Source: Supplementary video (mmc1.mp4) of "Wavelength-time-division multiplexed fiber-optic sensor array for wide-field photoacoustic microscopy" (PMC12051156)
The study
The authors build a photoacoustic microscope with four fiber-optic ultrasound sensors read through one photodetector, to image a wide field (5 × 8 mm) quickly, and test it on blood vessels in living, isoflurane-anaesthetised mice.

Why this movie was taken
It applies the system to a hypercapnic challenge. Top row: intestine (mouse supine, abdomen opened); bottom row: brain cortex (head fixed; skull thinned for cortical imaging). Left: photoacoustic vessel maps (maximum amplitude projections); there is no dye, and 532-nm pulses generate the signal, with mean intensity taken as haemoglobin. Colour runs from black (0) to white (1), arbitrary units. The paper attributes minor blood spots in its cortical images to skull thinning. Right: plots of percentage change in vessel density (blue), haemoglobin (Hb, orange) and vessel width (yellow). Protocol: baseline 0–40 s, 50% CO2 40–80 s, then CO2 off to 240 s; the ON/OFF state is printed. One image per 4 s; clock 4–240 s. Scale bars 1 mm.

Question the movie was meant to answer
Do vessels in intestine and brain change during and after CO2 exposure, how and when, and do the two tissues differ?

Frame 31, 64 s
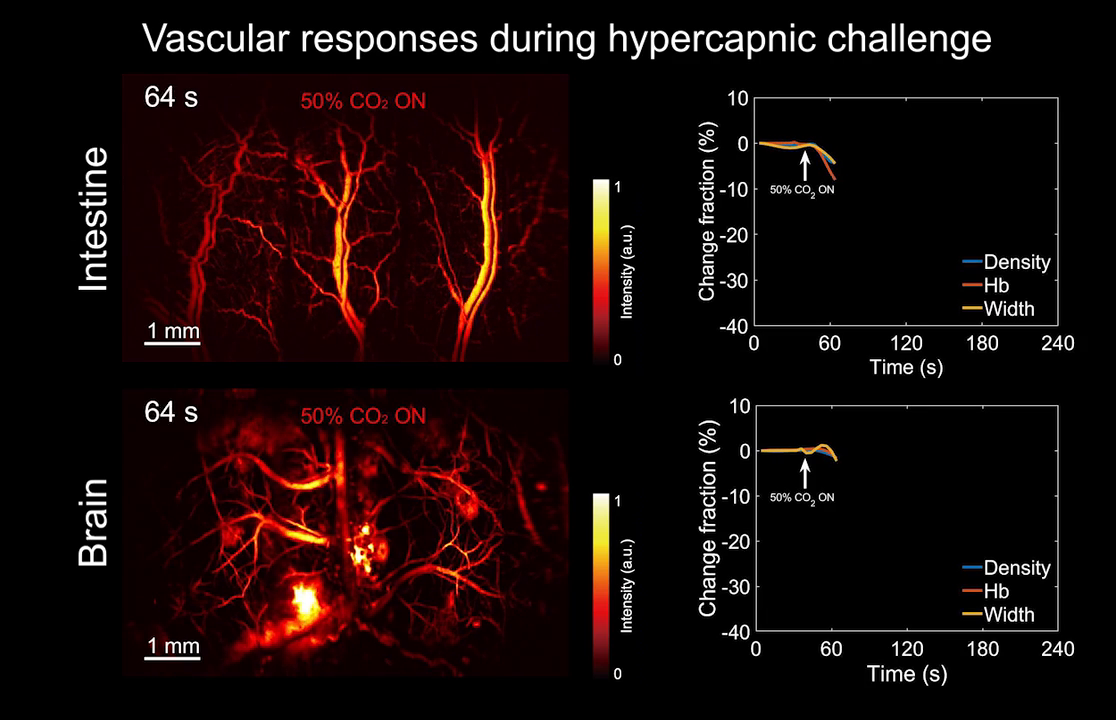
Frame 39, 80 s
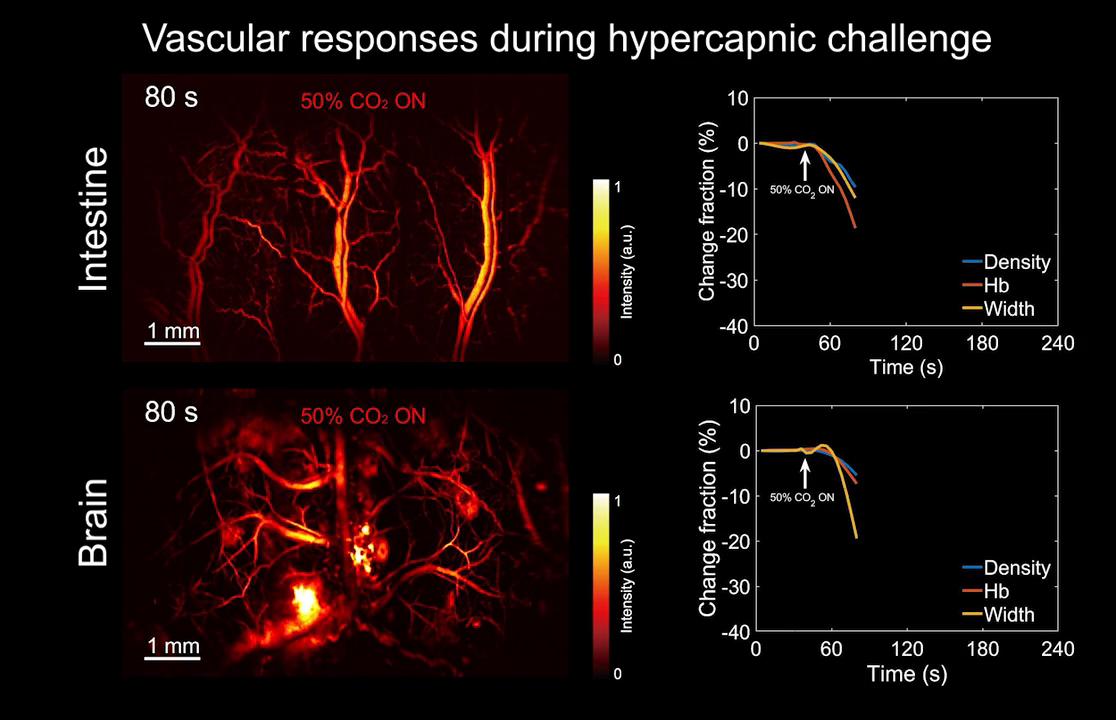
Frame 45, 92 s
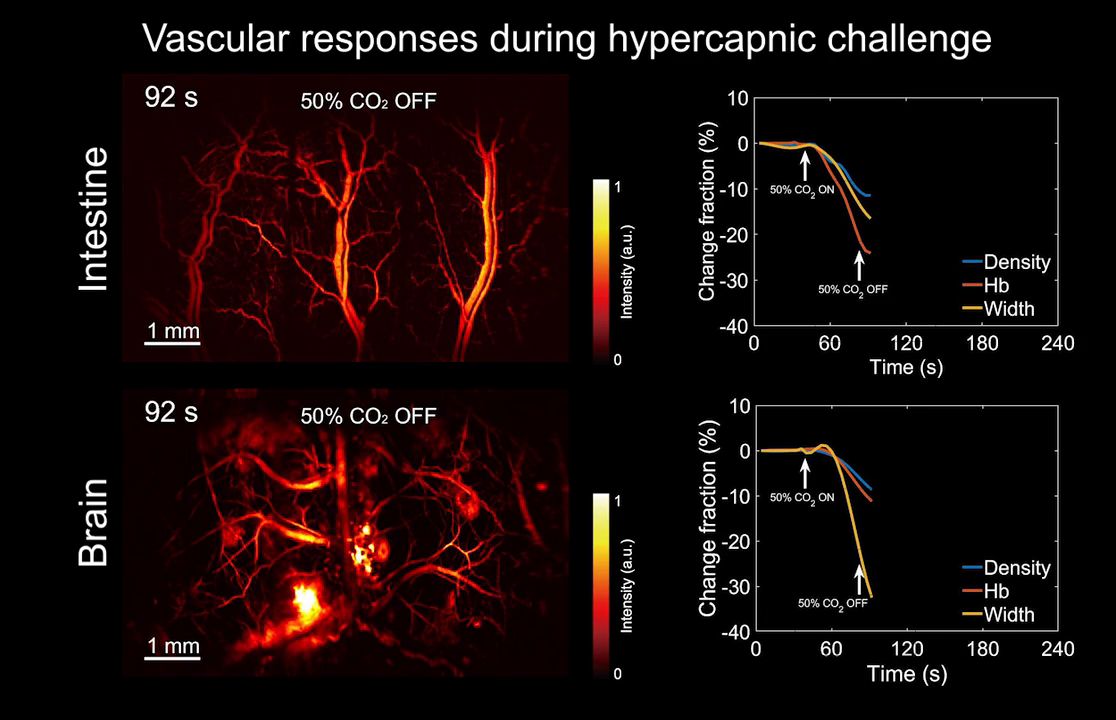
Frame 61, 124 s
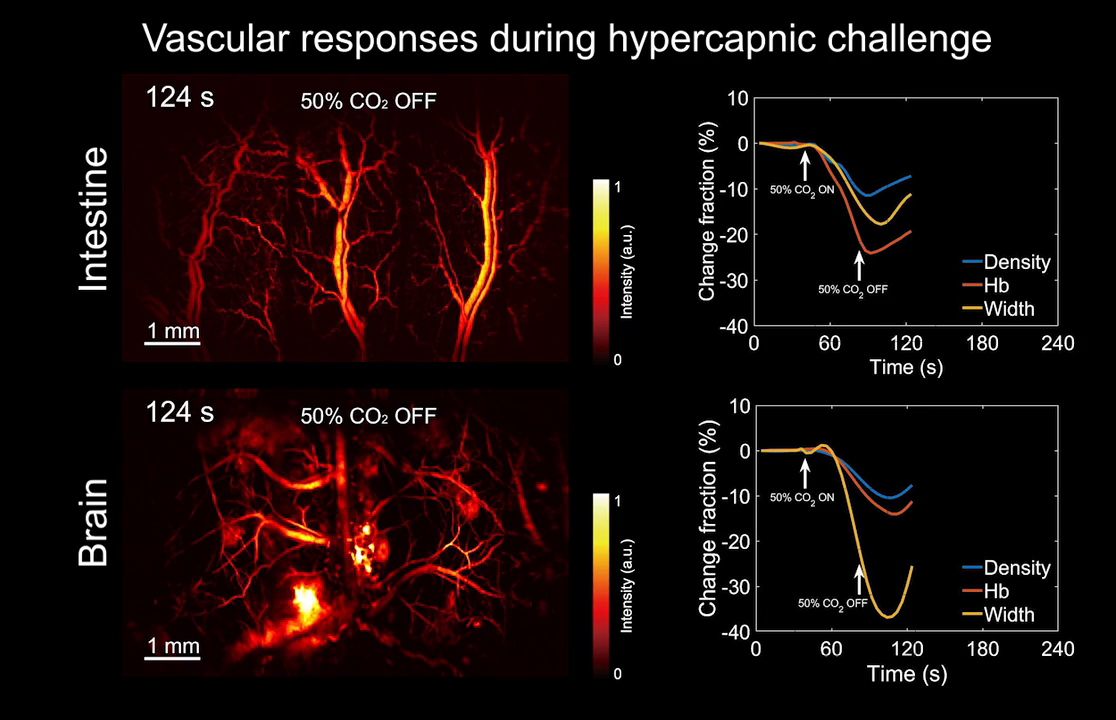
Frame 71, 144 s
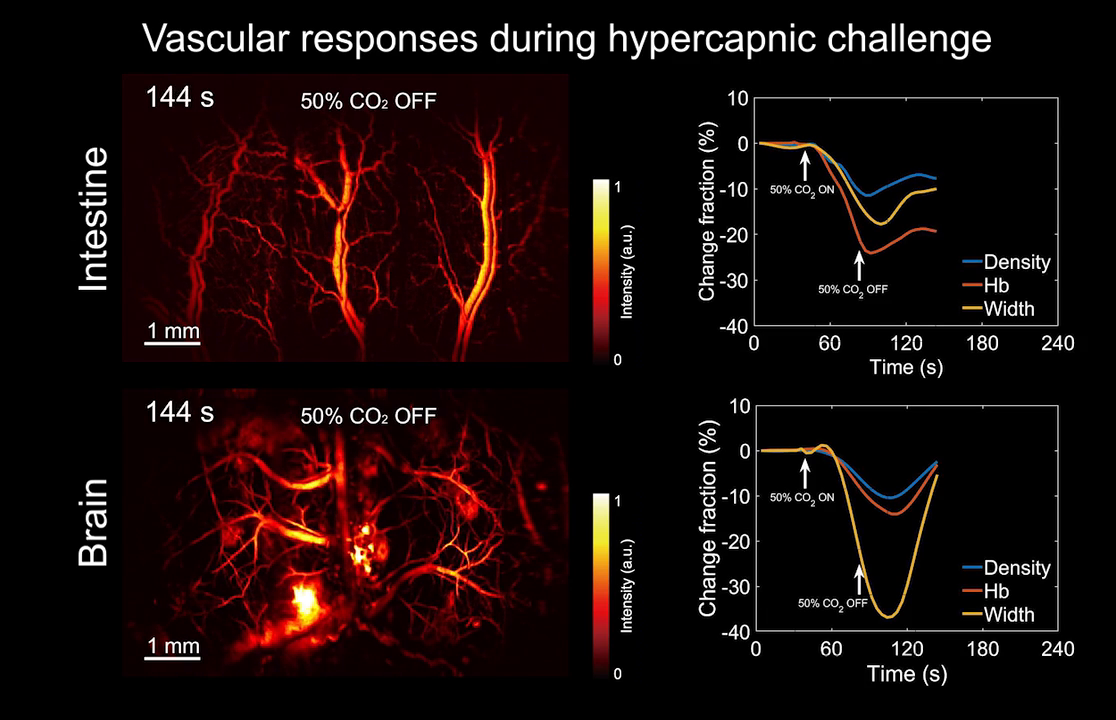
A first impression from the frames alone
Calibre and blood content are ranked oppositely in the two tissues. At the lowest point, cortical width is about -37% but haemoglobin only about -14% and density about -10%. In the gut, haemoglobin falls most (about -24%), then width (about -18%), then density (about -11%). If content scales with width squared, the gut pattern is roughly expected, whereas a uniform 37% narrowing in cortex should remove well over half the blood. Resolved cortical veins narrow by no more than about 10% and mostly dim. Either small cortical vessels constrict strongly out of proportion to large veins, or the width algorithm responds to falling contrast. Steady extravascular blood patches would also dilute cortical haemoglobin.

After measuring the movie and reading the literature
Cortical vessels dim under CO2 more than narrow
In one mouse movie the plotted 37% narrowing of brain vessels during a CO2 challenge cannot be recovered from the displayed images, where 0 of 30 measured vessel pieces narrow by even 20% while 22 of 30 dim by at least 10%, and steady blood spots hide part of that dimming.

Not testable here: the authors' width code, their native-resolution images, other animals, and which vessels are arteries. The cause of the plotted curve is therefore inferred.

Raised CO2 normally widens brain arterioles (20% CO2; 5% CO2, with veins unchanged). A 37% cortical narrowing with only 14% loss of haemoglobin signal would be surprising. The plots do show it: cortex width -36.8%, haemoglobin -13.9%, density -10.2%; gut haemoglobin -23.9%, width -17.6%, density -11.2%.

The images do not show such narrowing. Of 30 cortical vessel pieces, 4 narrow by 10% or more and none by 20%, while 22 dim by 10% or more. The three arrowed vessels of Fig. 5 change width by +9, -1 and -9% and signal by -49, -67 and -3%. The test can see narrowing: an imposed 37% shrinkage reads -35 to -39% in three of four vessels (it overshoots in the fourth), and even with display blur it should read -18% or more. Vessels too fine for this display could still constrict, and some real narrowing near 10% is likely, with one vein segment at -20%.

Whether the published curve tracks contrast is less certain. A fixed-level width falls 31% over pixels, but only 23% for the median piece, and the paper states a Gaussian fit. The curve matches vessel dimming in time, but so does every other dip in the data (r 0.95-0.99).

The haemoglobin half of the mismatch is dilution: blood patches lose 6%, and without them cortex loses 22.6%, like gut at 22.9%. In the paper's n = 4 figure haemoglobin falls least in both tissues, so the reversal is absent. Gut density and haemoglobin differ between movie and figure, for a reason I cannot establish.

One lead remains. Presumed veins dim by 10% or more in 10 of 14 segments, presumed arteries in 2 of 10; all 6 vein trees fall below all 3 artery trees. Vessels were chosen after seeing the map, large trunks lose only 9-14%, and the left artery tree does not return to baseline. One animal cannot settle it.

Nearest opened work, PMC9095888, already shows intensity-dependent loss of segmented vessel volume in photoacoustics. Verdict: the ranking is in the plots, strong constriction is not supported for resolved vessels, the blood-patch explanation is supported, and the algorithm explanation is plausible but unproven.

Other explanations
A. Strong constriction of small cortical vessels (about 15% as the main cause of -37%). For: a blurred 2.7-px vessel narrowing by 37% would itself dim about 52%, close to ROI1's -49%; vessels below display resolution are untestable here. Against: the same model predicts -18% FWHM, whereas three ROI1 segments read +9.3, -1.7 and +5.8% (baseline frame SD 1.9%); a 68-um vessel dims 55% with -6.6% width against -27% predicted.

B. Modest real narrowing (about 60% that some exists). For: 4 of 30 brain pieces narrow by 10% or more and none does at recovery; largest left vein -9.8%, ROI3 -9.1%. One right-vein segment fits -19.6%, the strongest vein fit against me; it recovers only to -11.4%. Too small for -37%.

C. Defocus, drift or illumination change of the whole field. Against: patches lose 6%, crossing vessels in ROI1 diverge (-49 and -3.5%), shift 0.2 px or less. Local depth or focus effects are not excluded.

D. Display saturation or scaling. Saturated pixels below 0.5%. A clipped floor would exaggerate narrowing, not hide it (inference).

E. Deoxygenation. At 532 nm the two haemoglobins absorb similarly (established knowledge), so 45-55% is too large for it alone (inference).

F. Content proportional to width squared: a weak expectation, since a maximum-amplitude projection averages over area and blood absorbs 532 nm within tens of um (established knowledge and inference).

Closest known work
Nearest opened: PMC9095888 (passages), photoacoustic mesoscopy with simulated and string ground truth, where auto-thresholding loses vessel volume as SNR falls. Same kind of intensity-dependent bias; theirs is static and depth-related, not a CO2 response.
PMC12051156 (source, opened): same data, read as constriction.
PMC11369082 (passages): 20% CO2 for 10 s dilates mouse pial and penetrating arterioles; opposite in sign to the source's constriction, but milder CO2 and sedation.
PMC12927245 (passages): 5% CO2 enlarges arteries, vein area unchanged; no haemoglobin signal, mild CO2.
PMC9110749 (passages): photoacoustic mouse brain; nitroprusside hypotension widens major vessels and constricts microvessels. Different challenge.
PMC11931294 (passages): locomotion lowers total haemoglobin in draining veins. Vein-specific fall, different stimulus.
PMC9734171 (passages): gut photoacoustic endoscopy with a laser ultrasound sensor; threshold and skeleton vessel analysis, chemical inflammation, no CO2 result found.
Left as new: only the application of a known bias to this data set, and the unconfirmed vein-artery contrast.

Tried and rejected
Correlation of arrow amplitude with the plotted width as evidence: rejected as non-specific, since any dip correlates at 0.95-0.99. Gut label swap as a full explanation: minima fit, recoveries do not, and my gut map mean (-22.9%) fits the movie's Hb label. Uniform dimming as the whole cause: only -17 to -24%. FWHM by calibre class: no class beyond -3.6%. Drift and saturation: rejected.

Readings not relied on: ROI3 side branch +56% width and ROI2 bright vessel (frame SD 22%), both sampled along the pixel grid; artery segment -44% width; several gut fits that do not return, such as +80% or -39% at recovery. Brain recovery was taken at 180-208 s because map mean steps down near 212 s. A check and the last part of a check failed in code and were redone.

